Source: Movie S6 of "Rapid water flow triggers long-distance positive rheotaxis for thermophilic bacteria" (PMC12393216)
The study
The authors film single cells of T. thermophilus HB8, a rod-shaped, non-flagellated hot-spring bacterium, on glass under a heated microscope, with and without water flow, and test the part played by type IV pili and their motor proteins. Cells are classed as "vertical" (attached to the surface by one pole) or "horizontal" (long axis lying near the surface).

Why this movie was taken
It compares vertical cells of two strains before any flow is applied. Top row: wild type (WT). Bottom row: ΔpilT2, a deletion mutant lacking PilT2, one of two putative ATPases of the pilus machinery. Each row has five panels, apparently one cell of interest per panel; other cells may enter the view. Phase contrast, no fluorescent marker, nutrient-free buffer, no flow; the paper's experiments with this strain are at 70°C. The printed clock runs from 00:00 to 00:30 (30 s); the related analysis uses 1 s intervals. Scale bar 5 µm.

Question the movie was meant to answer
How do the position and orientation of pole-attached cells behave over 30 s without flow, and does this differ between WT and ΔpilT2?

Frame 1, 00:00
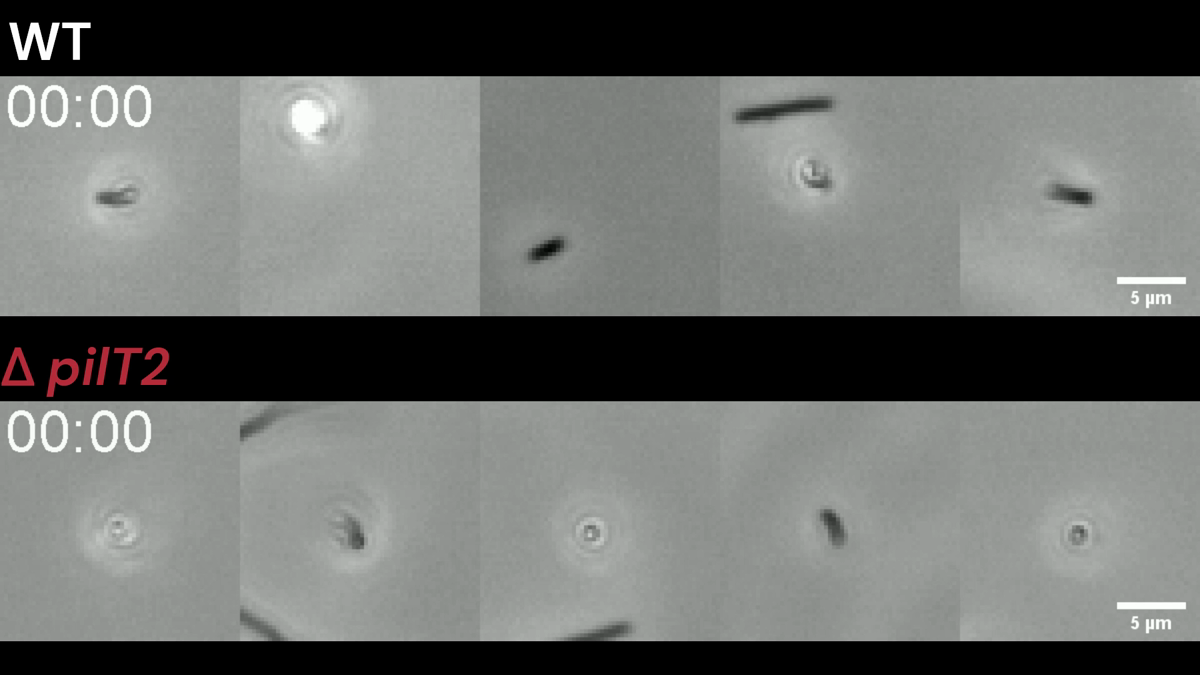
Each subject here is a *Thermus thermophilus* rod held to hot glass by one pole, the rest of its body projecting into still buffer. In this species, type IV pili emerge at the poles. Known pilus machines extend a fibre by polymerising pilin, let its tip stick, then retract it with an ATPase motor, pulling the cell toward the anchor. PilT2 is a putative motor ATPase, probably acting in retraction. Deleting it tests whether an upright cell needs it to move or reorient, or merely to stay attached. Without flow, any lasting displacement should come mainly from the cell, whereas thermal motion could only jiggle or swivel a tethered body.

At time zero both strains include cells raised to varying degrees. Three ΔpilT2 cells and one WT cell are seen nearly end-on, as compact ringed spots, and the saturated WT spot is probably another steep cell whose body lies out of focus. The others lean, projecting as short, often one-end-blurred rods about 2–3 µm long, against roughly 7 µm for the flat-lying neighbour in the fourth WT panel. Starting posture therefore overlaps between strains, so losing PilT2 does not prevent upright attachment. One frame cannot show whether any pilus is working.

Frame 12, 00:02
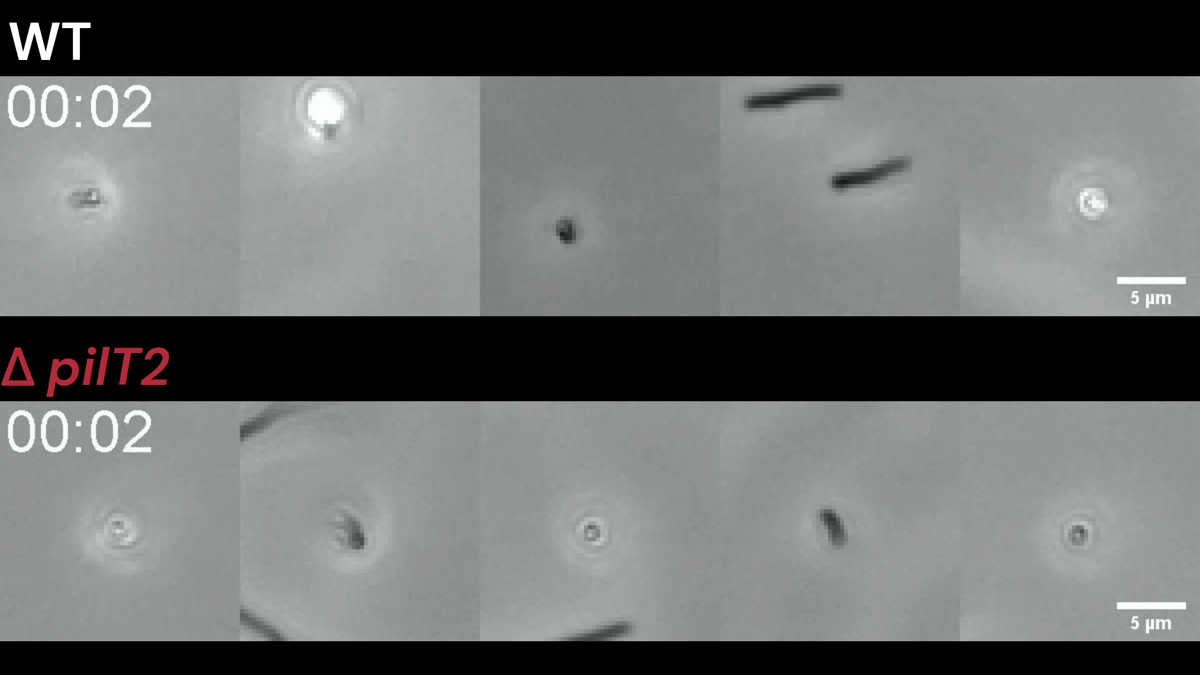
Wild-type cells are repositioning and changing tilt within two seconds, while all five ΔpilT2 cells hold essentially the same place and angle. The fifth WT cell rises from a leaning rod to a nearly end-on spot within the first second, with its sharply focused pole staying roughly in place. The fourth does the reverse, dropping between 1 and 2 s from steep to nearly flat, about 6 µm long with one end still slightly raised. The first and third WT cells swing and steepen, their centres shifting by about 2 µm while one end of each stays near where it was. The second cell's bright spot moves over a micrometre beside a small dark mark that hardly moves, probably its attached pole, so its raised body is swinging over a held base.

Polar pili pulled in from different sides probably turn the body about the held pole, while release or changing tension alters tilt; no pili are visible. The mutants' stillness argues that thermal jiggling alone is a poor explanation, unless they are tethered more rigidly. PilT2 thus seems needed for this movement, not for holding on.

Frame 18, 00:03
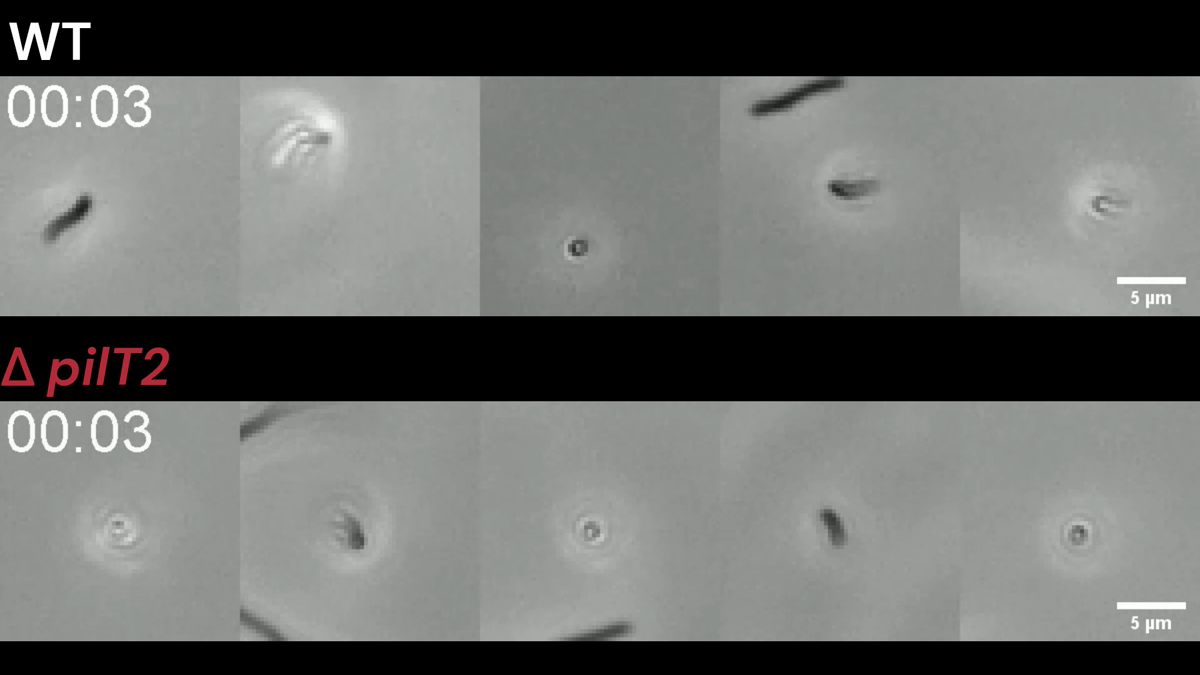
Wild-type cells reverse posture within a second, so standing and leaning look like interchangeable states of one attached rod. The fourth cell, nearly flat at 2 s, lifts again, foreshortening from about 6 to 3.5 µm while its sharply focused pole stays almost in place as a pivot. The first does the opposite, lowering into a focused rod about 4 µm long. The second swings out of its bright spot into a leaning body, confirming that it was steep, and the fifth tips slightly off end-on. The third stands nearly end-on and moves about 1.5 µm.

Such opposite changes in still buffer fit pili being pulled in and let go independently in each cell, though no pili are visible. A loosely tethered rod in hot, thin water could also swing thermally, so travel of the attached pole is stronger evidence for motor pulling than tilt alone.

All five ΔpilT2 cells keep their position and angle. Their pili need not be inert: in another movie of this study, beads near a ΔpilT2 pole are still drawn toward it, so retraction may persist but too weakly, too rarely or too evenly to turn the body.

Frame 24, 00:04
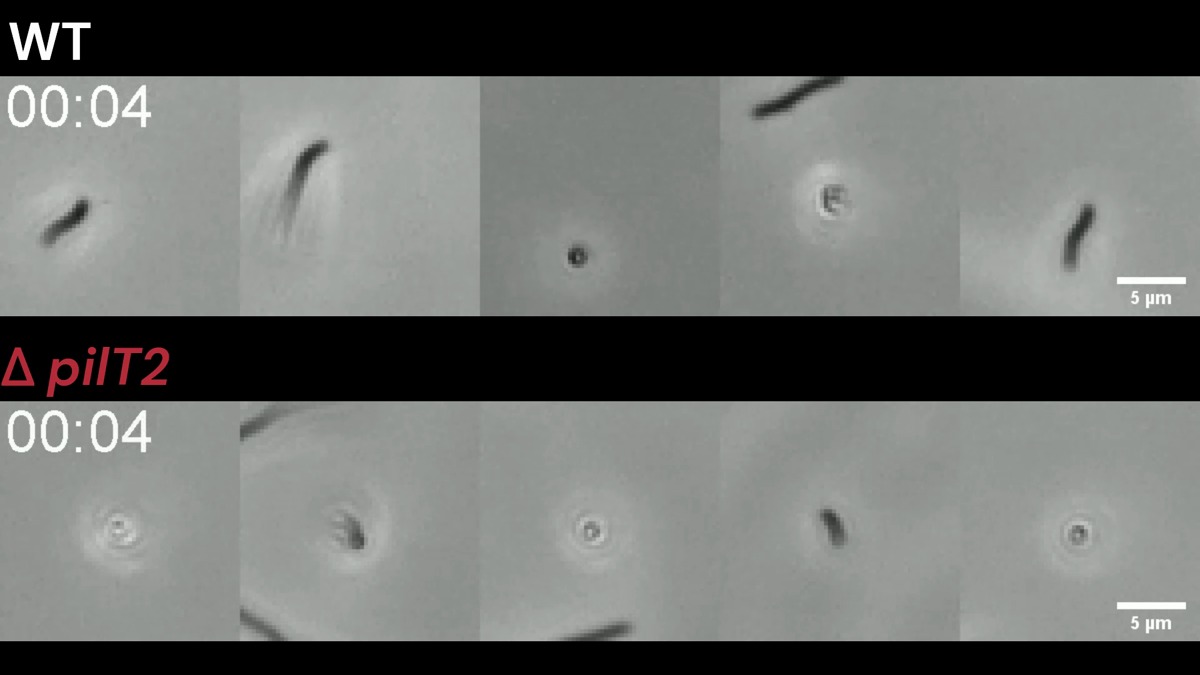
Wild-type cells mainly tip about a held pole here. The second cell tips from steep to shallow while its focused pole stays nearly fixed. Its body now projects at least 7 µm, with the far end blurred and so still raised, which shows that its earlier compact form was foreshortening. The fifth also lowers, into a focused rod about 5 µm long, while the fourth stands up from leaning to nearly end-on.

The third stays nearly end-on but its centre shifts by about 0.7 µm. Polar pili pulled in sideways could carry the pole that far, but a modest lean over a fixed pole would move the centre of this short body about as much, so travel is not established. A hinge-like fall could follow pilus release or thermal swinging on a loose tether.

The first wild-type cell barely moves, so active cells also pause, probably between pulls. A brief rest is therefore not a mutant trait by itself; what sets ΔpilT2 apart is that all five cells have kept their place and angle over 4 s.

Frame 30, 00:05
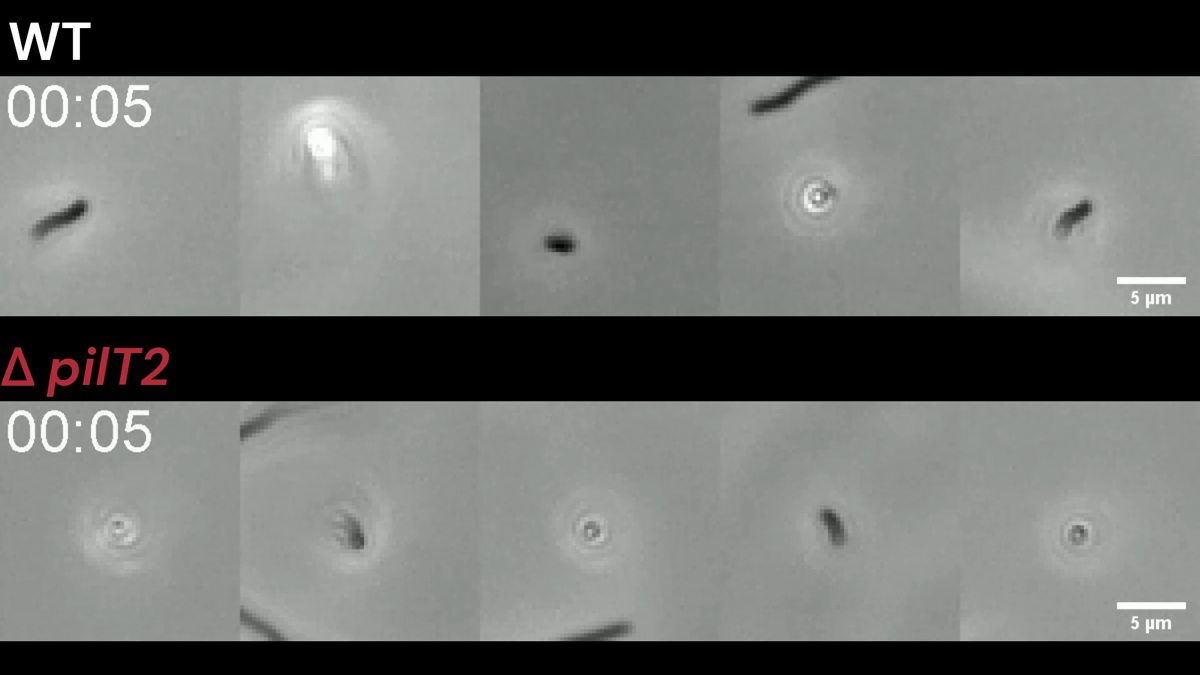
Wild-type cells keep switching posture without losing their hold, and the reversals look increasingly motor-driven. The second cell has stood back up within a second: its projection of at least 7 µm collapses into a bright, steep form like its starting one, while its attached pole stays nearly in place. The fifth also pivots about its held pole, swinging sideways and shortening from about 5 to 3 µm as its free end lifts, whereas the first lowers slightly.

By my rough estimate, thermal motion would turn a hinged 7 µm rod only about 10–15° per second in water this hot, so the second cell's much larger swing weakens the thermal explanation. Pili pulling from different sides of the pole could probably lever the body up, though none are visible.

The third cell tips about one end that stays in place, its centre moving about 1.6 µm. The fourth tips across its pole: its bright raised part moves over 1 µm while the dark mark at its base stays within about 0.3 µm. Neither needs the pole to travel. All five ΔpilT2 cells remain fixed, so attachment persists without this repositioning.

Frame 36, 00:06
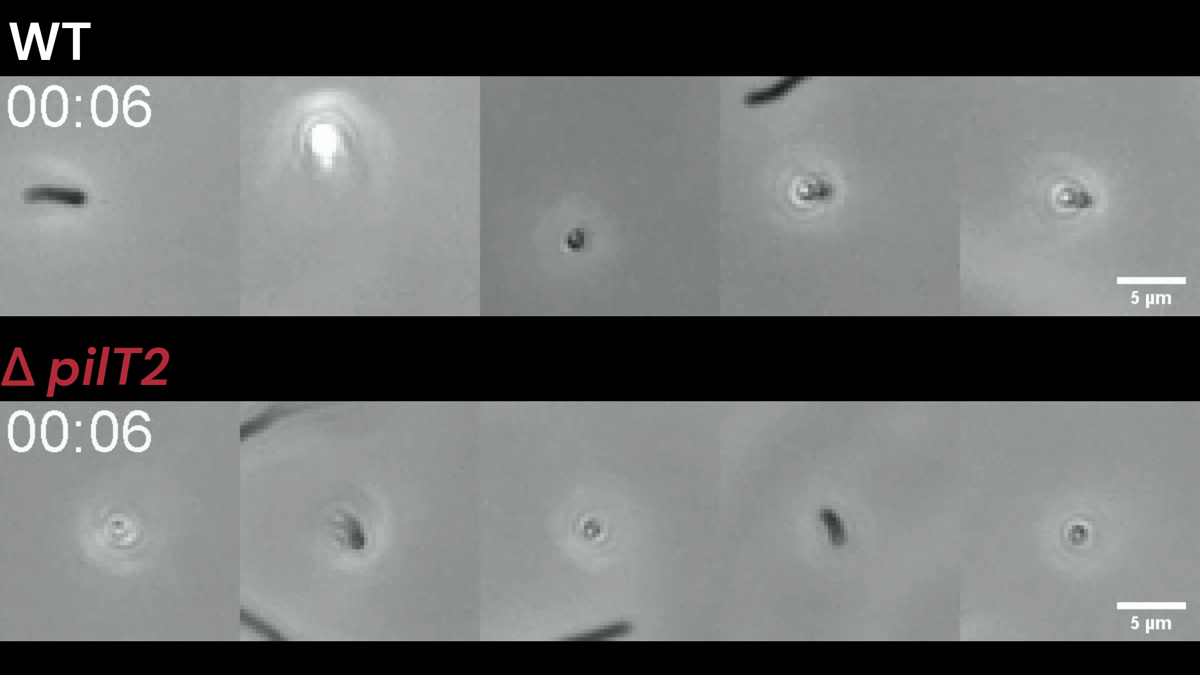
Wild-type cells are mostly reorienting around held poles rather than travelling, so the pole acts as a flexible joint. The first cell swings sideways by about 30° while its projection stays near 4.5 µm and its sharper pole moves only about 0.5 µm, so direction can change without much change in tilt. A shorter rod jiggles more, so this swing alone could be partly thermal.

The third and fifth cells rise to steep or nearly end-on postures, while the fourth tips slightly off end-on. The third cell's centre shifts by over 1 µm, but it stands up near where one end of its leaning body lay, so much of that shift probably comes from pivoting rather than pole travel. Uneven pull from several pili around the pole could steer these bodies, though no pili are visible.

The second cell stays steep, becoming only slightly more compact. Four ΔpilT2 cells keep both place and angle; the third begins to tilt very slightly, its centre shifting by only about 0.1 µm. That is far less than any wild-type swing and suggests a stiffer hold as well as weaker or missing pulling.

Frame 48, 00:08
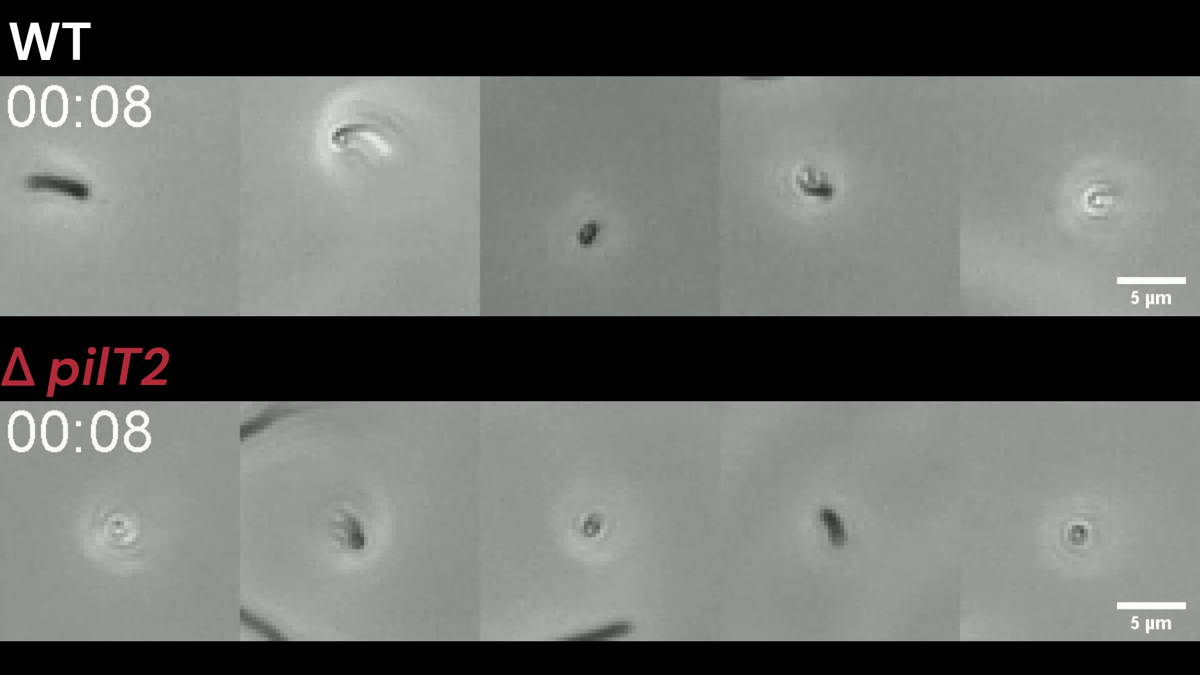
Wild-type cells move in two postures here: the flat-lying neighbour beside the fourth cell slides about 1.5 µm and almost leaves view over 2 s, while the flat neighbours in the ΔpilT2 panels stay put. This fits one polar pilus machinery both crawling flat cells and repositioning upright ones, with PilT2 probably contributing to retraction, though other causes of the mutants' immobility remain possible.

The second wild-type cell stays steep until 7 s, then tips within a second into an arched body, so the rod itself may bend as it falls. The fourth lowers and then rises again. The fifth stands nearly end-on within the first second, mostly by pivoting over its focused pole, then pauses. The third shifts nearly 1 µm after 7 s, while the first swings only slightly.

All five mutants keep their places. The third continues the slight tilt it had already begun by 6 s, its body darkening to one side while its centre moves less than 0.1 µm further, possibly a thermal wobble, so their hold need not be completely rigid.

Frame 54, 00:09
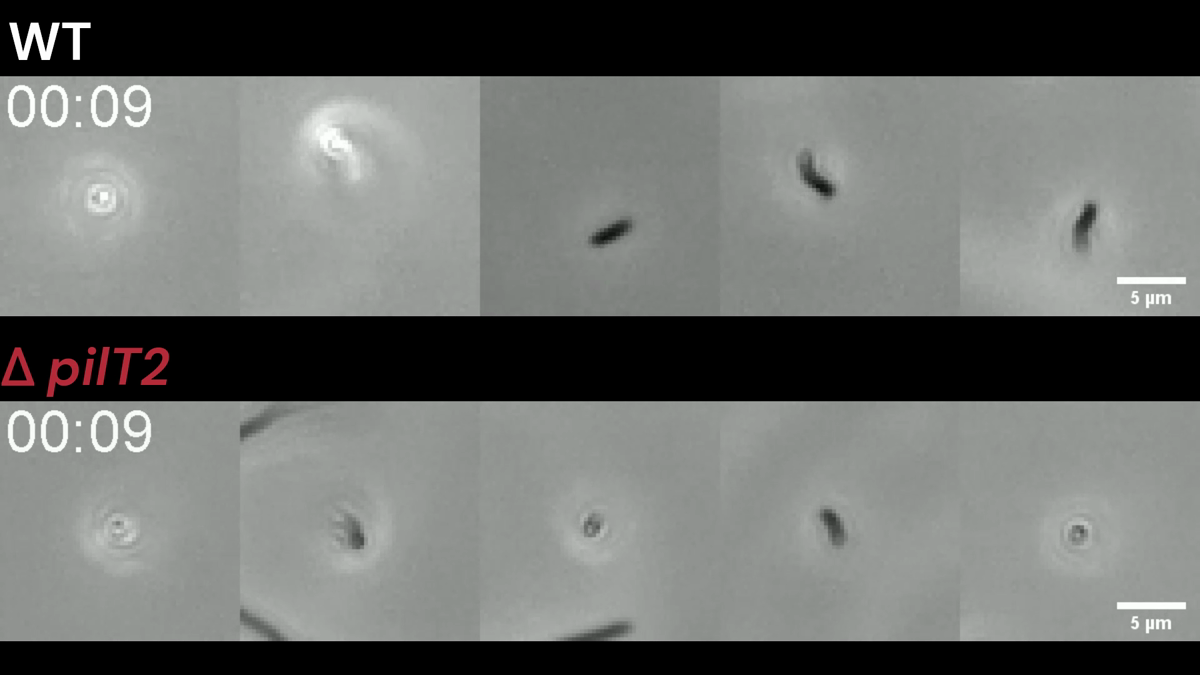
Wild-type attachment behaves as an active pivot here: all five cells change posture within one second, two rising and three lowering. The first makes the largest change, going from a nearly flat 4.5 µm projection to an end-on spot about 1 µm beyond its sharply focused end. Tilting alone would leave that pole in place, so it has probably also been dragged sideways, at a speed well within the roughly 3 µm/s measured for pilus retraction in this species (PMC12024867).

The second cell draws its arched body into a steeper form, with its pole almost unmoved. The third, fourth and fifth lower into focused rods between 3.5 and 4 µm long; the third and fourth hinge close to one end, while the fifth's sharper end also shifts somewhat under 1 µm. Pilus release or slackening could let them fall, though none is visible.

All five ΔpilT2 cells stay put. The third's slight tilt grows a little further, but its centre has moved less than 0.3 µm in all, so its wobble is small beside any wild-type swing.

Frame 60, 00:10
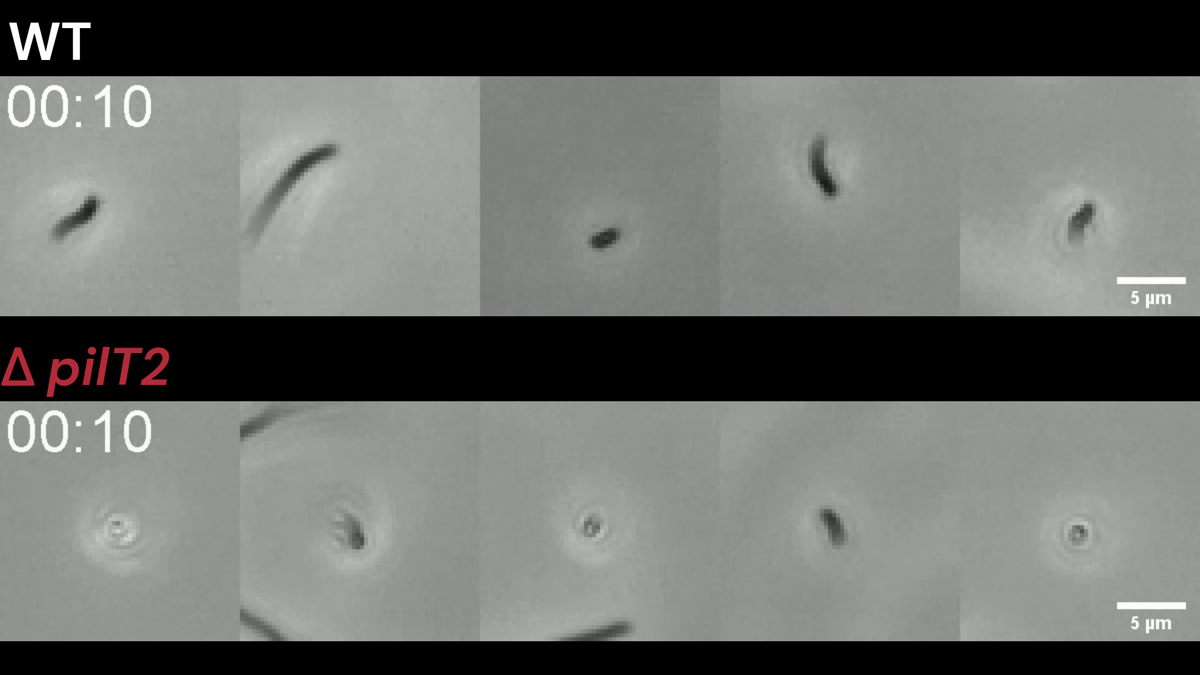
Wild-type cells spend this second mostly pivoting: all five keep one end within roughly 0.5 µm while their bodies change angle. The second makes the largest swing, from steep to a shallow, curved projection about 9 µm long. Its held pole stays sharp and its faded far end is probably still raised, so the cell is longer than the earlier 7 µm projection suggested. The first drops from end-on to about 4 µm. The third and fifth foreshorten as they rise, while the fourth swings roughly 25° and lowers slightly.

Earlier I suggested that slackening pili could simply let cells fall, but by my rough estimate a rod this thin sinks only tenths of a micrometre per second in hot water, too slowly for the second cell's drop. Lowering, like rising, is therefore probably driven by pilus pulling, or by recoil when an opposing pilus lets go; neither is visible.

All five ΔpilT2 cells hold their places. The third's slight tilt is already partly undone, as expected if a body on a slightly compliant tether wobbles and settles back.

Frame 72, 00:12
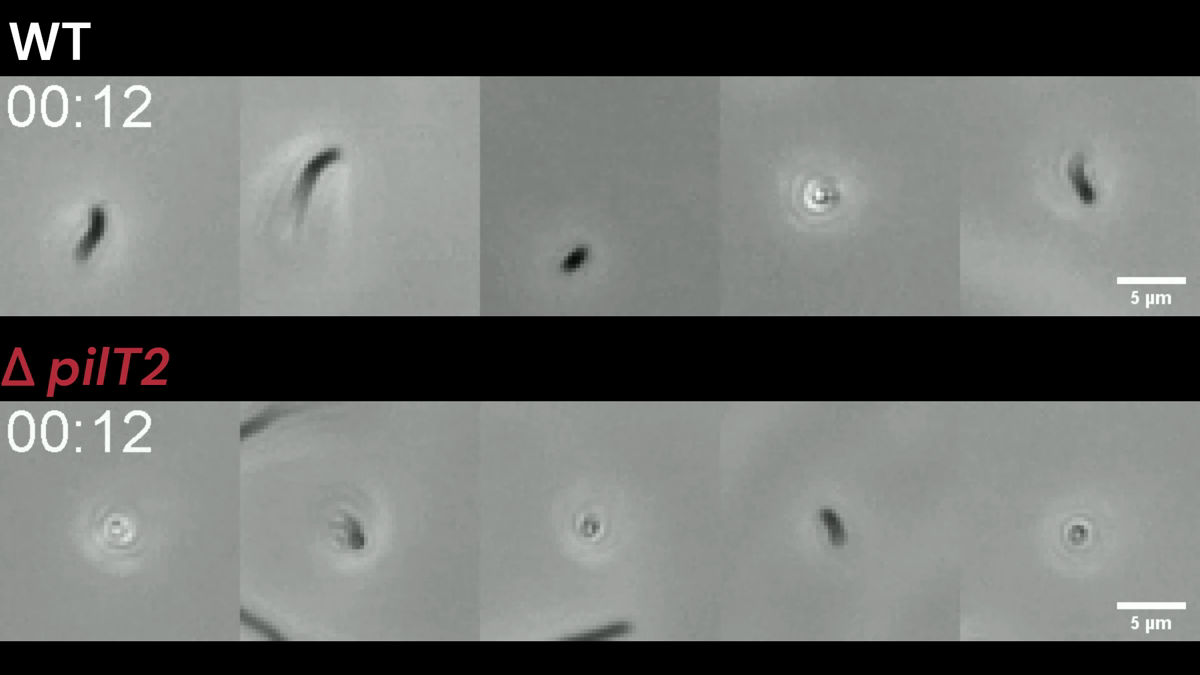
Wild-type cells turn in many directions about poles that stay put, so the attachment works more like a ball joint than a simple hinge. The fifth cell shows this best: it rises to nearly end-on by 11 s, then leans the other way by 12 s, while its sharp pole stays within about 0.5 µm. The fourth stands up in two steps over its focused pole. The second foreshortens from about 9 to 6.5 µm as it lifts, and the first swings about 30° sideways. Pili pulling from different sides of the pole, in turn, could probably produce this, though none are visible.

The third cell's centre jumps over 2 µm by 11 s, yet one end stays within about 0.3 µm while the short body swings around it. Centre shifts alone therefore overstate pole travel.

The ΔpilT2 cells show no such motion: four stay still, and the third only settles further back from its slight tilt.

